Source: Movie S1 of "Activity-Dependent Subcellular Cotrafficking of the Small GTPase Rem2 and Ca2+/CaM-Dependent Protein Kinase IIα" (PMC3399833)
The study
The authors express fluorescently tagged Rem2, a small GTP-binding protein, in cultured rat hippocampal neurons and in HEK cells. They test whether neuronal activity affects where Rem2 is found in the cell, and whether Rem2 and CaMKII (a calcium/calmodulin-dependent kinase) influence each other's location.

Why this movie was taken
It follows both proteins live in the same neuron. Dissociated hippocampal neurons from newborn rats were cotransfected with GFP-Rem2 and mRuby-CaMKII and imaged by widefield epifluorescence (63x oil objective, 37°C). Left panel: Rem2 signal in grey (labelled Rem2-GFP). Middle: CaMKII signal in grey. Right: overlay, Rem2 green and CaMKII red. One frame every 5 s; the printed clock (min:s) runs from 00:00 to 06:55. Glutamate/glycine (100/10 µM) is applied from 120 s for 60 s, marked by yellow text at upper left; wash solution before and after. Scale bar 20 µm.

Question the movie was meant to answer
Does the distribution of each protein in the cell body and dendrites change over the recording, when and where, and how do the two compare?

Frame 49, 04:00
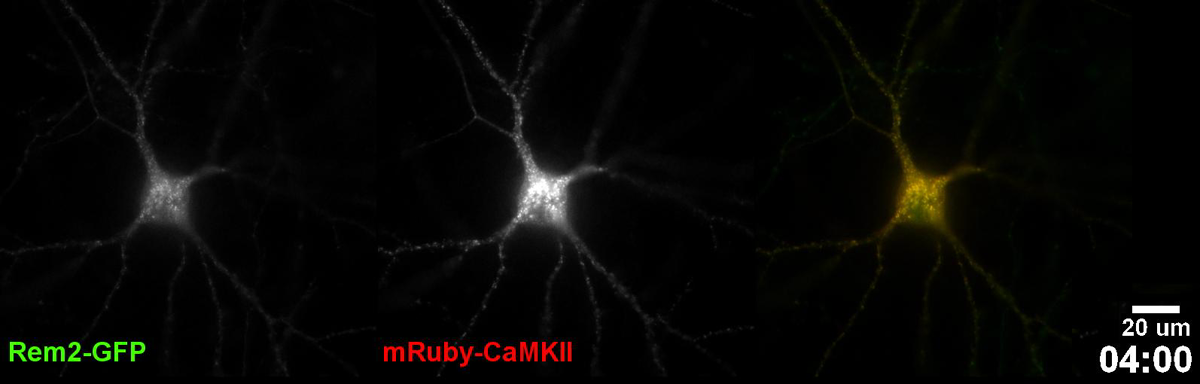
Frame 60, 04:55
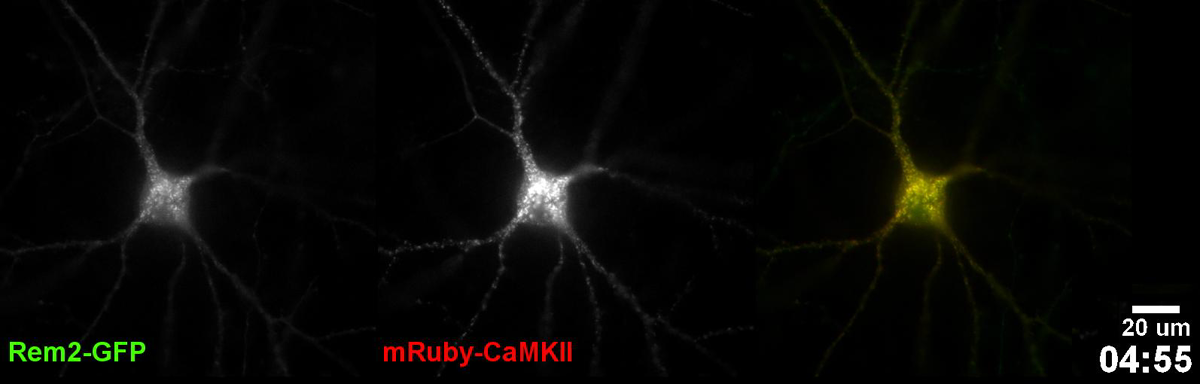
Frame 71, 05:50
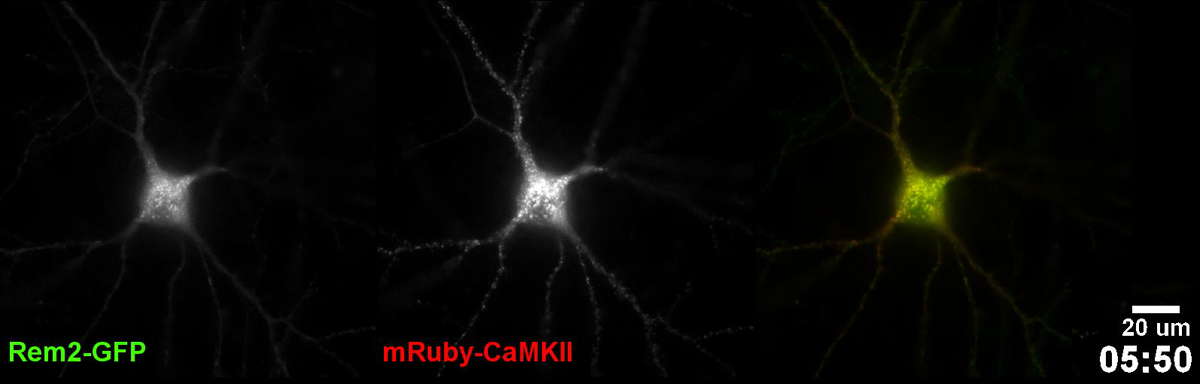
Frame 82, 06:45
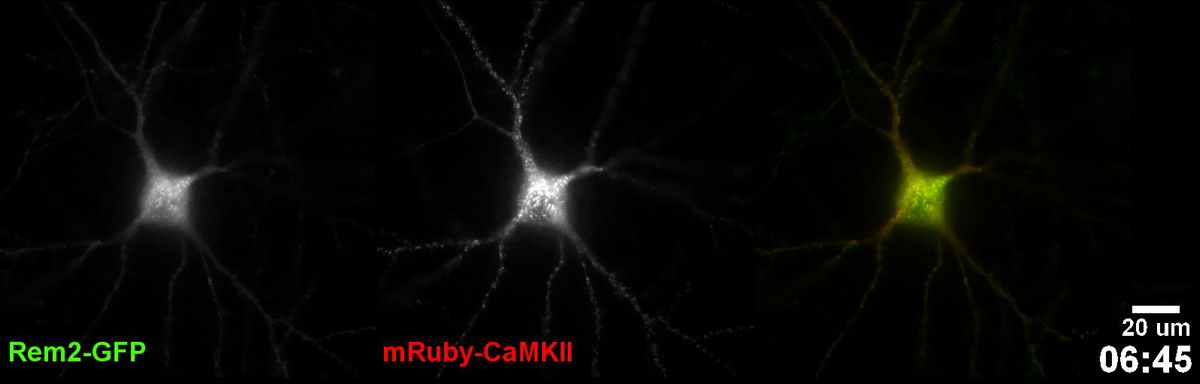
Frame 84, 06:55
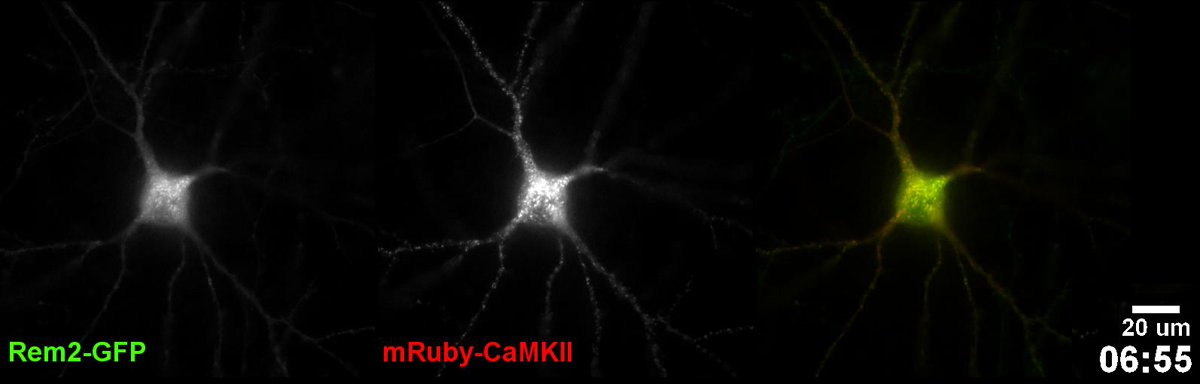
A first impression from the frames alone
Rem2 brightness and Rem2 clustering come apart in opposite ways in soma and dendrites. Seen, using the notes' measurements: by 05:50 the soma has regained about 93% of its resting Rem2-to-CaMKII balance while its grains are still obvious, whereas the dendrites are smooth yet have slipped to about 65 to 70%. Clustered but bright, and dispersed but dim, is the reverse of what energy transfer from GFP to mRuby inside clusters predicts, so energy transfer cannot be the main cause of the dimming at this stage. Inference: Rem2-GFP is probably acting as an accidental pH reporter. If so, acidity does not by itself hold Rem2 in clusters (dendrites release it while still acid), and somatic CaMKII clusters can persist after pH recovers.

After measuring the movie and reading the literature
Rem2 brightness and clumping part ways after glutamate
In one neuron filmed after a glutamate pulse, tagged Rem2 becomes bright again in the cell body while still clumped there, but in the dendrites it partly unclumps and gets dimmer, so clumping alone does not set its brightness.

What could not be tested comes first: nothing here measures pH, donor lifetime or GFP without a red partner, and there is one cell and no second movie.

Within that cell the first reader's observation holds. Glutamate dims Rem2 everywhere within about two frames, then it clumps. After washing, the compartments part. The soma's Rem2-to-CaMKII ratio climbs from 0.70 at 04:00 to 0.90 at 05:20 and 0.97 at 05:50, while its grain is still 88% of peak near 05:20 and 66% near 05:50. Dendrites rebound to 0.78, then fall to 0.68. Around 05:50, 12 of 12 soma tiles are above 7 of 7 dendrite segments, and four of four traced dendrites keep less Rem2 contrast than the soma. 'Smooth' overstates it: 37-62% of the dendritic contrast remains and still follows CaMKII, and by the end the soma is no more clumped than the dendrites. The contrast is clearest at 04:55-05:30.

The case against energy transfer inside clusters is good. At onset the soma has 59% of its dimming with 12% of its grain, and early clusters and gaps dim alike. One measurement leans the other way: late somatic clusters have a lower ratio than gaps (0.91 against 1.07), which fits Rem2 leaving CaMKII but does not exclude some transfer. In Fig 2C a Rem2 neuron with no red partner mentioned also looks dim and then recovers; its display scaling is unknown.

Acid dimming of GFP is the best cause for the first, cell-wide fall, but it is inferred from established properties of the tags. The second dendritic fall is less secure. It spreads outward from the soma at about 1.6 µm/s (35 dependent positions on four dendrites, Spearman 0.65), and coincides with Rem2 leaving clusters. Rem2 draining towards the soma, or a moving pH change, could both do this. So the claim that dendrites release Rem2 while still acid is untested.

The paper plots clustering, not brightness. Fig 6C shows somatic Rem2 clusters declining while CaMKII stays, so part is already printed. The Fig S2 legend reports dendritic clusters outlasting somatic ones, the reverse of this cell, so the order of release should not be generalised. Its clustering factor is normalised to cell brightness, which removes overall dimming.

What is new is modest: in one neuron, GFP-Rem2 brightness reports neither its amount nor its clustering. This is probably a new instance of acid dimming.

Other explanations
1. Energy transfer from GFP to mRuby in clusters as the main cause: 0.07. For: the proteins bind; late somatic clusters have a lower Rem2/CaMKII ratio than gaps. Against: dimming leads clumping, early clusters and gaps dim alike, soma brightens while clumped, dendrites dim while unclumping. Transfer in diffuse complexes is untested.
2. Rem2 released in dendrites moves towards the soma: contributor to the late dendritic fall 0.4; main cause of somatic recovery 0.1. For: outward-spreading fall; lowest ratio just outside the soma; Rem2 alone falls in 5 of 7 segments. Against: about 1.6 µm/s over 40 µm is fast for protein diffusion (inference); whole-field Rem2 rises from 0.61 to 0.73 meanwhile, so transfer alone does not refill the soma. An outward-moving pH change would look similar.
3. Swelling or focus: 0.05. Against: CaMKII in the same pixels does not follow.
4. Bleaching or lamp: 0.02. Against: reversible in soma, abrupt onset, average of faint objects unchanged (some single objects do fall).
5. Ratio, saturation or display artefact: 0.03. Against: Rem2 alone, unsaturated pixels and gamma tests keep the divergence.

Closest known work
Nearest opened: PMC3399833 (source): same movie, clustering curves by compartment; left as new is the brightness record and its separation from clustering.
PMC4368532 (opened at search words): after longer NMDA insult, CaMKII sensor redistribution outlasts its activation; a similar separation of clustering from another state, but no Rem2 and no pH statement in the passages seen.
PMC11244776 (opened at search words): Rem2-CaMKII energy transfer by lifetime imaging in spines (CaMKII donor); shows transfer is possible, not bulk dimming.
PMC7019030 (opened at search words): GFP-CaMKII translocation normalised to total fluorescence, so brightness change is removed.
PMC3160366 (opened): surface pHluorin-GluA2 with NMDA; no match for acidification.
From memory only, not found by search and not opened: Rathje 2013 (pHluorin-GluA2 reporting NMDA-induced acidification) and Hudmon 2005 (pH and CaMKII self-association). Leads, not tests.

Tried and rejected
Rem2-panel-only neurites as a no-acceptor control: too faint and unidentified. Two-dimensional spot covariance in dendrites: disturbed by shape change and sub-pixel drift, and it did not show clean smoothing; replaced by line profiles. Whole-field budget: haze and out-of-field dendrite prevent a verdict on transport. A nuclear box as a CaMKII-free test: it dimmed like the rest but contains out-of-focus CaMKII.

